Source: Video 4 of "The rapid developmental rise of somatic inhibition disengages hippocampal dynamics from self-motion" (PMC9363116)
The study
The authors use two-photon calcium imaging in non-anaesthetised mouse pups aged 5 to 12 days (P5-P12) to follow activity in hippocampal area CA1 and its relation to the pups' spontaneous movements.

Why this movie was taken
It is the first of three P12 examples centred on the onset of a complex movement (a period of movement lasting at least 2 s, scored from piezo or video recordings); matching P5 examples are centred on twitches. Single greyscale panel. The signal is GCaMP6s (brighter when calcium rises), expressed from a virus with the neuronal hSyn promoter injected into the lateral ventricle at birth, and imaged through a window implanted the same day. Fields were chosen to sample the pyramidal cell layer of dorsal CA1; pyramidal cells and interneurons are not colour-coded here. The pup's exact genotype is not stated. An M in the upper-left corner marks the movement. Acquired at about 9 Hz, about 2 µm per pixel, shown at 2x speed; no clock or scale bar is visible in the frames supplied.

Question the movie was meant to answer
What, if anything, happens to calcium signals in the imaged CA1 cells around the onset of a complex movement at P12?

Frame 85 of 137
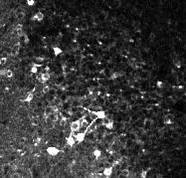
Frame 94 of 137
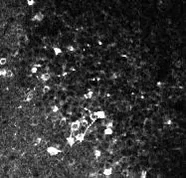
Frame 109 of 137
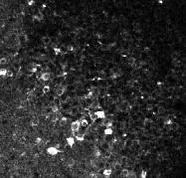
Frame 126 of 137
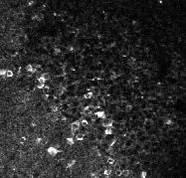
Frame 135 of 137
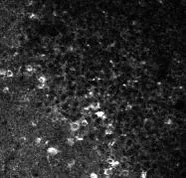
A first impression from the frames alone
Delayed, lasting loss of calcium signal below baseline that is deeper where cell bodies are dense. Frames: after a small peak near frame 79, dim somata and the signal between them decline to about a fifth below pre-movement level and have not recovered by frame 135. The cell-poor haze at the left and below changes less. The decline is gradual and texture is steady, unlike a single focal jump. Knowledge: GCaMP6s decay slows the visible onset of any silencing. Inference: a loss concentrated among somata would suit inhibition onto or near cell bodies better than a uniform loss of drive, which should also lower dendritic and axonal signal. The haze may be mostly out-of-focus or autofluorescent background, which would hide a real neuropil drop.

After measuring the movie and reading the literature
Hippocampal cells dim after movement at P12
After a 12-day-old mouse pup moves, the calcium glow of its hippocampus falls about a fifth below its earlier level, as the authors already report; in this one movie the dimming looks weaker where cell bodies are sparse largely because that zone first brightened, so it does not show a loss confined to cell bodies.

Limits first. The test of mechanism needs an activity-independent channel, layer and cell-type labels, and silencing of interneurons; none exists for this movie. The regional comparison rests on one movie.

The dimming itself is real. A P12 pup moves and, some two seconds later, the calcium signal over CA1 sinks to 0.82 of its pre-movement mean. It does so in 3 of 3 P12 movies, which represent two fields, and in 0 of 3 P5 movies, which brighten. New brightening events drop from 9-26 per image to 0-5 for most of 1.8-3.3 s after onset, then begin to return. The clip ends about 4.4 s after onset, so 'has not recovered' says little; Video 5, which runs longer, climbs back to 0.93.

The regional claim is weak. With one mask the cell-poor area ends higher than the soma-rich area (0.905 against 0.828 by tiles). With a slightly different mask the difference is not resolved (0.848 against 0.829, CI -0.037 to 0.080), and in grey levels the cell-poor area loses more. Nor did the cell-poor zone change less: at pixel level it first brightened by 7-14% while the soma-rich zone did not, and both then fell by similar fractions at four thresholds. That rise does not look like glow from bright cells, as it grows with distance from them, but only 3 of 4 usable tiles show it and the low-texture parts of videos 5 and 6 do not. Ring-like pixels do not lose more than the gaps among somata, and texture does not predict deeper loss in videos 5 and 6. Unequal background could also produce the pattern.

So the step from 'concentrated among somata' to 'inhibition near somata' fails. Reduced drive would darken somata too. My account, inferred, is reduced pyramidal recruitment smoothed by slow GCaMP6s decay, with an early positive response and background in the cell-poor zone. A small axial shift remains possible, since dimming is close to a uniform scaling.

The paper reports the main event and cites this movie (figures). It argues for somatic inhibition from other evidence: staining, interneuron activity, axon imaging and a model. Its Fig 4D shows GABAergic axons at P9-10 also falling below baseline, so the undershoot is not special to pyramidal somata. The author response has P12 traces from few movements without a clear undershoot, a reminder that it is an average effect. What is left as new is a mask-dependent zone comparison in one field.

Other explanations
1. Perisomatic inhibition read from the regional pattern. For: soma-rich ends lower relative to baseline and crosses below it earlier (frame 87 against 104); GABAergic axons in the pyramidal layer are active at movement. Against: not resolved with a second mask, similar fall after the rise, no ring excess, 0 of 2 other P12 movies. Loss of drive would darken somata too. Probability that the pattern reports it: 0.12; the mechanism itself may still be true.
2. Unequal constant background. An offset of about 27 of 63 grey levels in the cell-poor zone would alone equalise the fractions; its larger loss in grey levels fits this too. Cannot be measured here. Contributes: 0.5.
3. Axial shift or tilt. For: near-uniform scaling; fine-pattern correlation 0.87 after noise correction. Against: drift <=0.2 px, gradual onset about 2 s late, similar in 2 fields, opposite in 3 P5 movies. Main cause: 0.07.
4. Bleaching or laser drop. Against: flat before M; Video 5 recovers; 29% of 112 bright blobs stay or rise. That blob count is weak: about half do so between baseline halves. 0.02.
5. Return to floor after raised pre-movement activity. For: the paper notes a build-up before movement at P12; deepest loss lies at a patch busy before M. Against: quiet baseline SD only 1-2%. Contributes: 0.3.
6. Chance or mask choice for the regional difference: CI includes zero with the second mask. 0.3.

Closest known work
Nearest: PMC9363116 (opened; source). Same: post-movement undershoot of CA1 cells at P10-12 and same proposed cause. Left as new: only the comparison of soma-rich with cell-poor zones, in one movie and mask-dependent.
PMC9762703 (opened, passages only): CA1 imaging at P3-19; treats homogeneous neuropil change as contamination and discards z-drift around locomotion; no movement-locked undershoot by zone in the passages read.
PMC11489827 (opened, word hits only): chemogenetic silencing of neonatal CA1; no movement-locked result in those hits.
PMC6428725 (not opened; abstract): dendritic calcium in CA1 interneurons of awake mice during locomotion; bears on the early rise.
PMC10217913 (not opened; abstract): somatosensory-evoked sharp waves in neonatal rat; no regional undershoot in the abstract.

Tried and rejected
Lateral drift (<=0.2 px). Repeated frames: 64 of 136 transitions are duplicates; unique images used. Ring excess: not found. Texture gradient in videos 5 and 6: not reproduced. Own-peak normalisation: replaced by a fixed window, since picking a maximum favours noise; falls remain similar. Scattered light from bright cells as cause of the cell-poor rise: not favoured, the rise grows with distance. Treating the tile difference as firm: dropped, CI includes zero with a second mask. Blob divergence as proof against a gain change: weakened, since baseline halves vary as well. Videos 5 and 6 as separate fields: rejected.

